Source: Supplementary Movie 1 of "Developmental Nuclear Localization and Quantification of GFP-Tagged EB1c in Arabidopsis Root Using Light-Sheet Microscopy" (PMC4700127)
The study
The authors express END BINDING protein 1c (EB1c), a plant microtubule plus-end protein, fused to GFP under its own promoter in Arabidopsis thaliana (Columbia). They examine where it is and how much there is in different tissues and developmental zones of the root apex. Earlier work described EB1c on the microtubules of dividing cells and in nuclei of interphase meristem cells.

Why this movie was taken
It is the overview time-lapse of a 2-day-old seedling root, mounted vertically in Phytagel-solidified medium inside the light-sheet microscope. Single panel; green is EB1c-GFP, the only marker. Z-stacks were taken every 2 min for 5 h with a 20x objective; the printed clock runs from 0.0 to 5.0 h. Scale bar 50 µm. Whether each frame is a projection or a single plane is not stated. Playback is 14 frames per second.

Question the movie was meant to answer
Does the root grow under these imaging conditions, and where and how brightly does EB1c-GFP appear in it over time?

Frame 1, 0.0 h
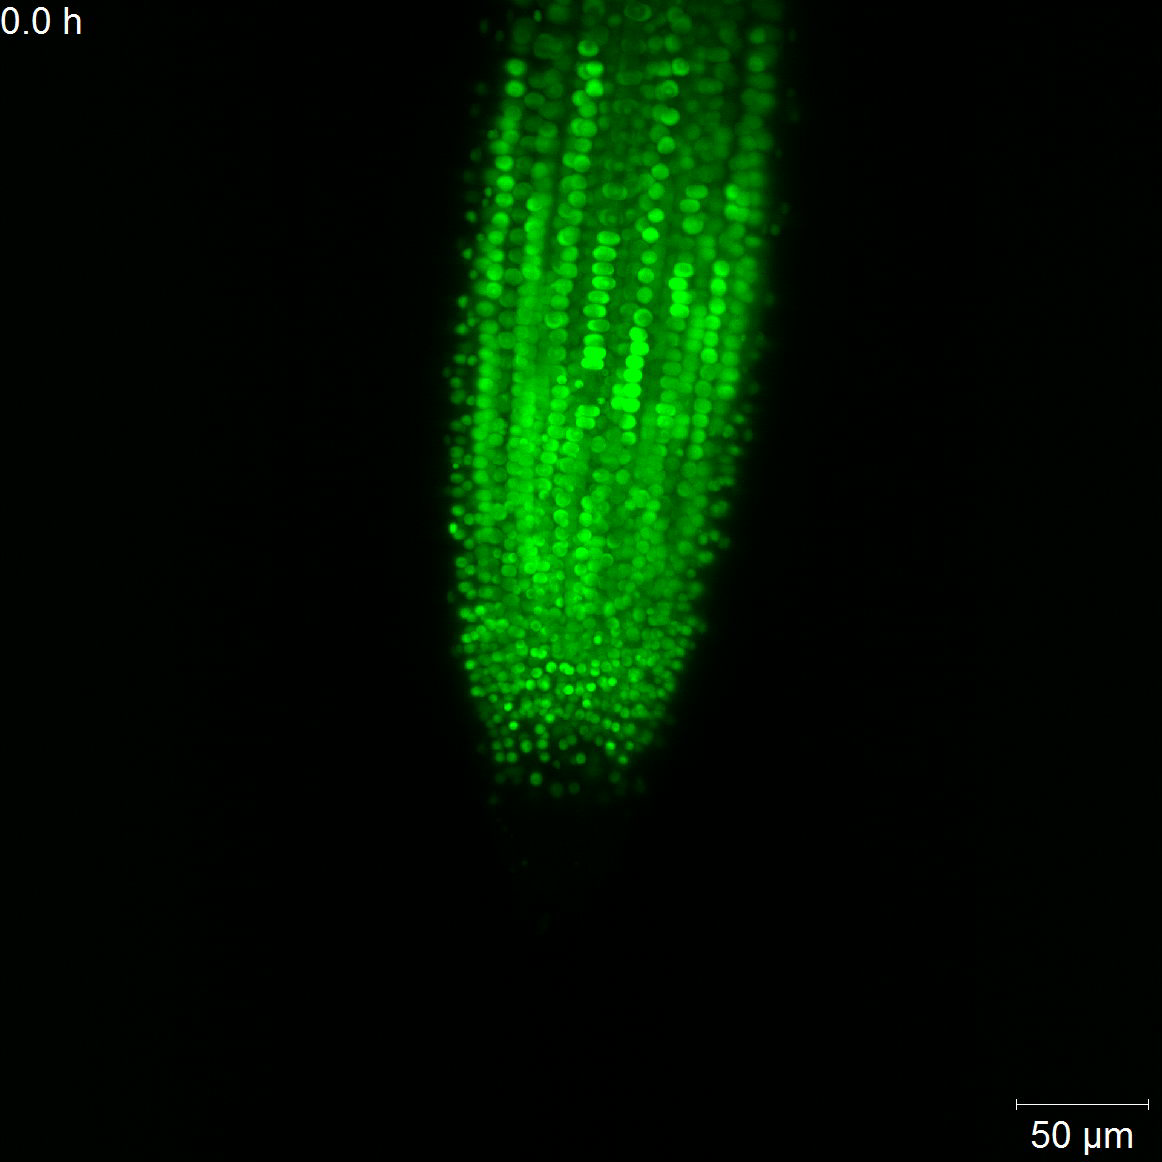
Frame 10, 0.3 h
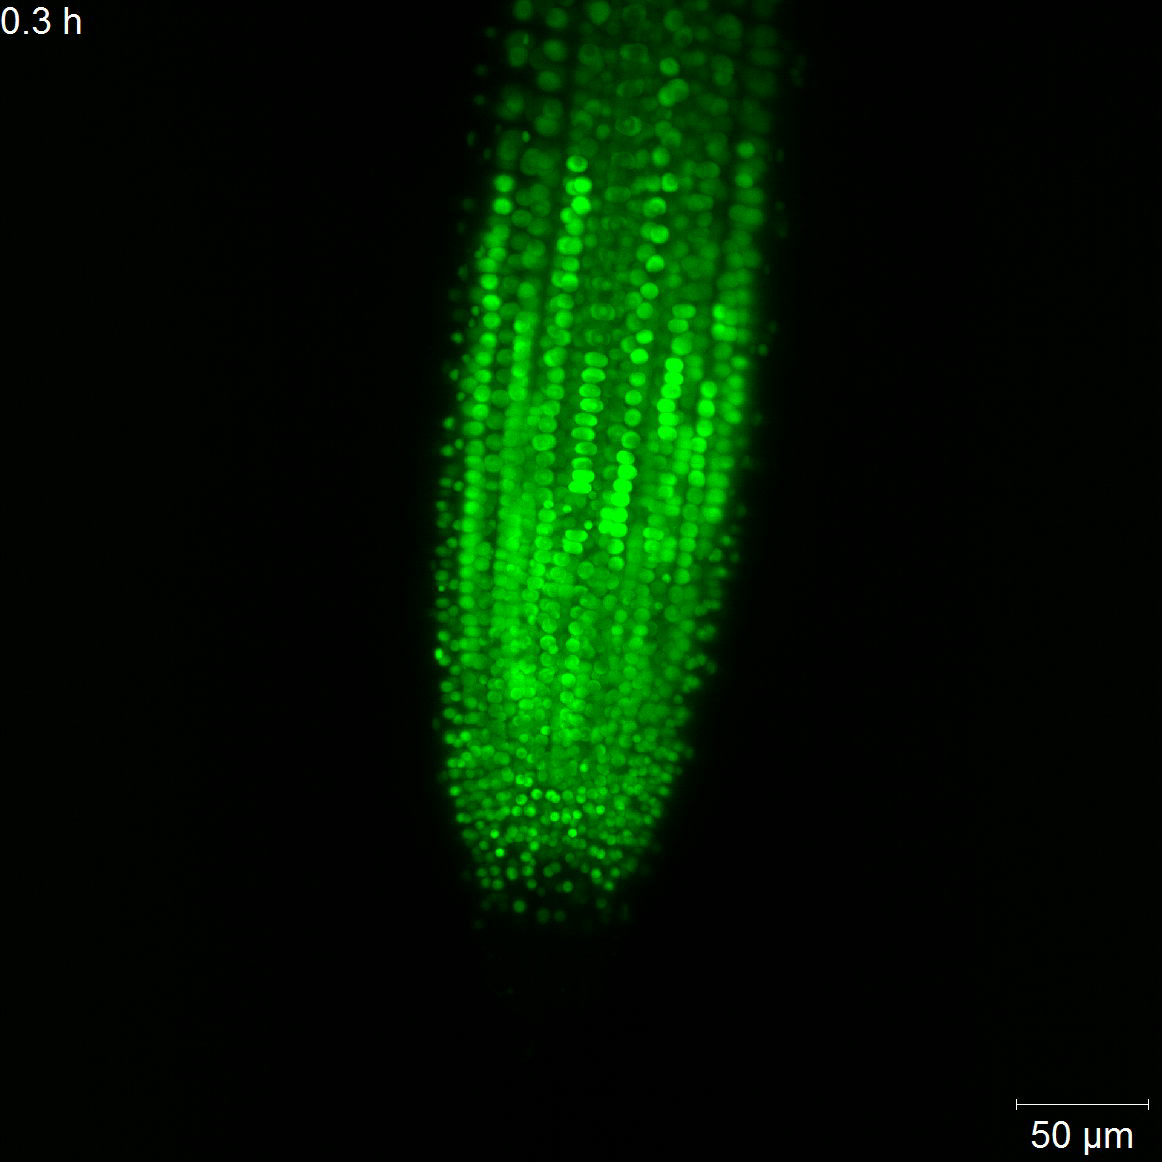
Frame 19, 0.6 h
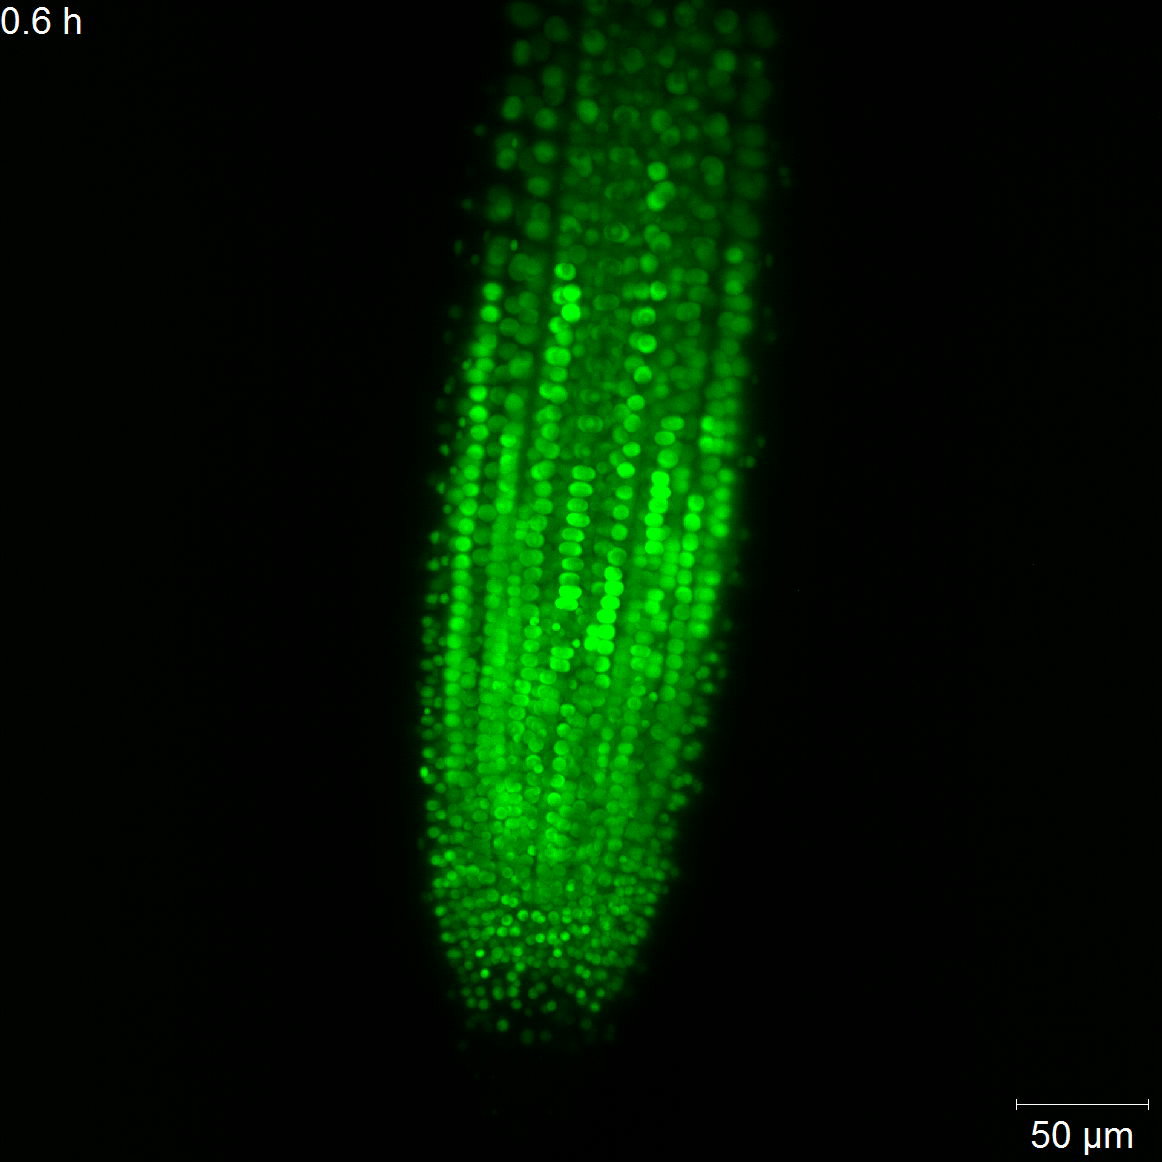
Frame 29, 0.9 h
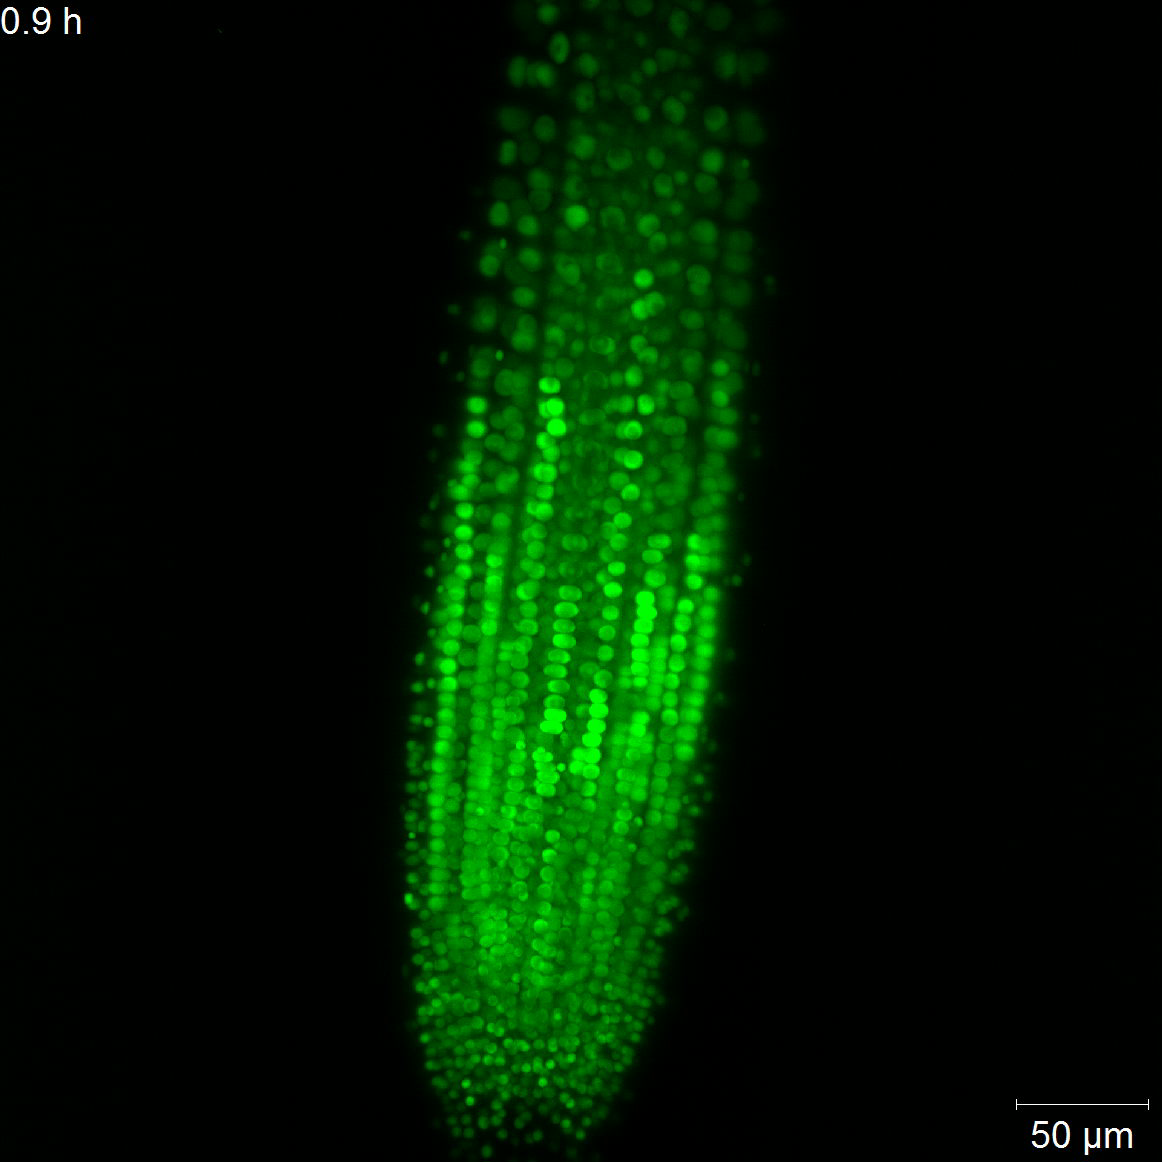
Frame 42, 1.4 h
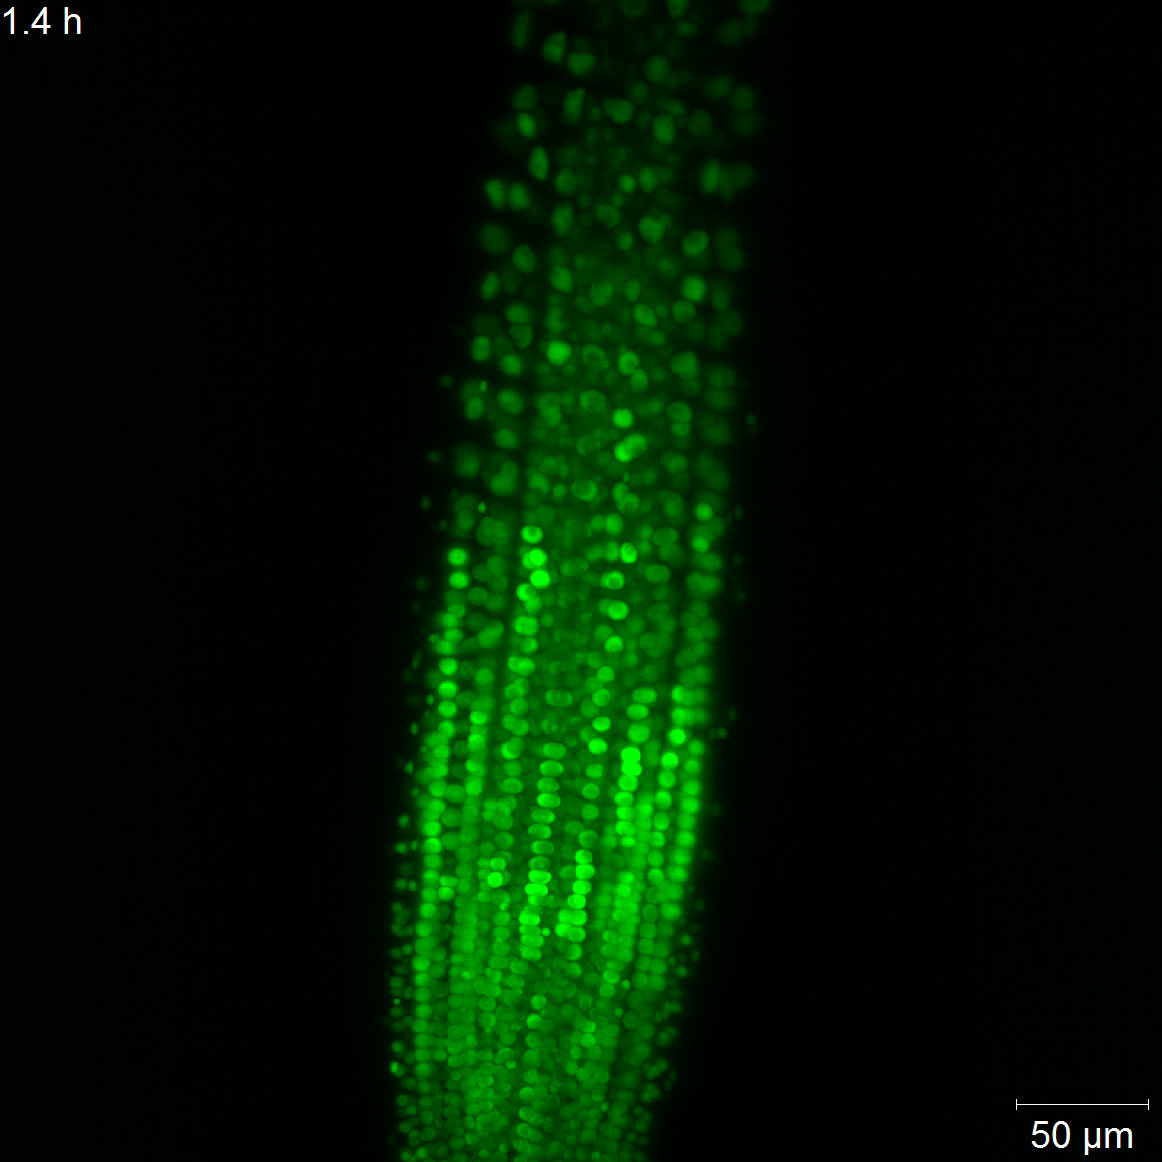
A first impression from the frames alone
The step from EB1c-rich to EB1c-poor nuclei stays with the same cells instead of sweeping through the files. Several files switch from bright to dim nuclei within about one cell. Each step travels with the same nuclei for about two hours while the tissue advances. A purely position-set meristem exit should hand cells across the boundary, so they should dim one by one. The step is also staggered: on one flank it lies roughly 50 µm nearer the tip than on the other. EB1c level may therefore be set per lineage or cell-cycle block, perhaps with whole packets of relatives leaving division together. Uneven illumination could explain some flank asymmetry, but not sharp steps between adjacent nuclei.

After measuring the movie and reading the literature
Bright-to-dim nuclear border travels with the cells
In one growing Arabidopsis root, the sharp border between nuclei rich and poor in the microtubule protein EB1c stayed with the same cells for about three hours in two of three cell files that could be tested, while those cells moved far enough from the tip that about four should have crossed a border held at a fixed distance.

Three tests the cause would need could not be run: lineage, each cell's last division, and whether a whole block dims together. What follows concerns one root.

Cells in a root are carried away from the tip as new ones form, and at some point stop dividing. In this line nuclei of dividing cells are rich in EB1c-GFP and those beyond the meristem are poor. The first reader claimed that the border stays with the same cells. Three files had a usable dim neighbour. The step stayed with its cells to frame 71 in all three, and to frame 101, about 3.3 hours, in two. In the third its leading nucleus slowly faded and the step weakened. Two further comparisons on the right flank had distant partners and are not counted; one of them declined from 2.4 to 1.7.

Crossing the border would need a nucleus to lose about half its signal. Between frames 21 and 63, none of 55 bright nuclei fell below 0.75 of its start; to frame 76, none of 33 did. The measurement can see modest fading, since 10 of 14 dim nuclei fell below 0.85 by frame 99, but no full crossing was caught to calibrate it.

Staying put matters only if cells were due to cross. In the two best files the leading nuclei fell behind the tip by about 13 µm/h, or 19 µm/h by eye in Figure 1C. At 8-9 µm per nucleus, about four cells should have passed a fixed border by frame 76. None did. In files nearer the tip only one or two were due, so those say little. Smooth, two-sided illumination cannot produce a travelling one-cell step.

The cause is open. A border renewed irregularly, by cell-cycle history, would fit; one packet shows a gap filled by two bright nuclei, read as division. But the paper's Figure 5 does not show newly divided nuclei to be brighter than other meristem nuclei. A border moving shootward for a few hours in a young, fast-growing seedling fits about as well. That relatives leave division together is untested. The flank stagger, about 43 µm, may reflect tissue type.

The source paper plots the same sharp step in single files (Figures 2-4) but does not follow it in time. The nearest idea elsewhere is histone H3.1/H3.3 balance marking cells in their last cycle. What remains new is that the step is carried by the same cells. More roots, a ratio marker and a cell-cycle reporter, followed for longer with the tip in view, would decide it.

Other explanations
1. Strict fixed-distance border with prompt dimming of each cell. For: the prevailing Ruler view; in C, D and E too few cells were due to cross to test it. Against: about 4 expected and none seen in A and B, and 0 of 55 bright nuclei near halving. In steady state slow GFP loss would blur the step, not keep it cell-bound (inference). About 0.1.
2. Border temporarily moving shootward in all files (meristem lengthening in a 2-day seedling, or a response to the chamber). For: step-tip distance rises from about 278 to 316 um in 2 h (Fig 1C, by eye); growth is about 2.4 um/min here against a mean of 1.69 +/- 0.72 in the paper. Against: this pace could not last long in a meristem about 300 um long (inference). About 0.4; one root cannot separate it from episodic exit.
3. Tissue or layer differences. For: files in different layers have different meristem cell numbers (Fig 4); this may explain the flank stagger and E. Against as cause of the main step: A's step lies along one outer file. About 0.1.
4. Uneven illumination, scaling, bleaching. Two-sided illumination; fall-off is smooth, 1.0 to about 0.46, and cannot hold a step through about 1050 px. About 0.05.

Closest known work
Nearest: PMC4700127 (source, opened in full). Same step along single files with nuclear size; static profiles only. Left as new: that the step stays with the same cells for hours while they drift from the tip.
PMC8513163 (opened passages): review citing Otero et al. 2016, where H3.1/H3.3 balance marks cells in their last cycle at the meristem end; a conceptual precedent. Otero itself was not found.
PMC5787709 (opened passages): Ruler, Timer and Sizer models; meristem exit described as positional.
PMC3120859 (opened passages): light-sheet nuclear tracking with a linear velocity gradient; supports the drift, no exit marker.
PMC9796171 (opened passages): transition-domain cells lose proliferation gradually.
PMC5483028 (abstract only): maize transition cells reach G2 before elongating.

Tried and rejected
My first draft compared bright and dim nuclei over unequal windows (dim ones were followed longer, to frame 149), which exaggerated the contrast. Matched windows keep the bright result but show that dim nuclei hardly fall in frames 21-63 either, so that control is weaker than first stated. The first linker gave no output; a faster one missed clipped leaders, so hand-picked seeds were used. A7's fall (0.68 in a check, 0.84 in frames 21-63) was not taken as a one-by-one event because its strip shows overlapping nuclei off the file line. G5 also fell slowly (0.71 by frame 111). The rise of D5 and D6 is the filling of a gap. Joint exit of a clone was lowered after Fig 5. Searches for packets leaving the root meristem together found no direct report among the titles and openings returned.

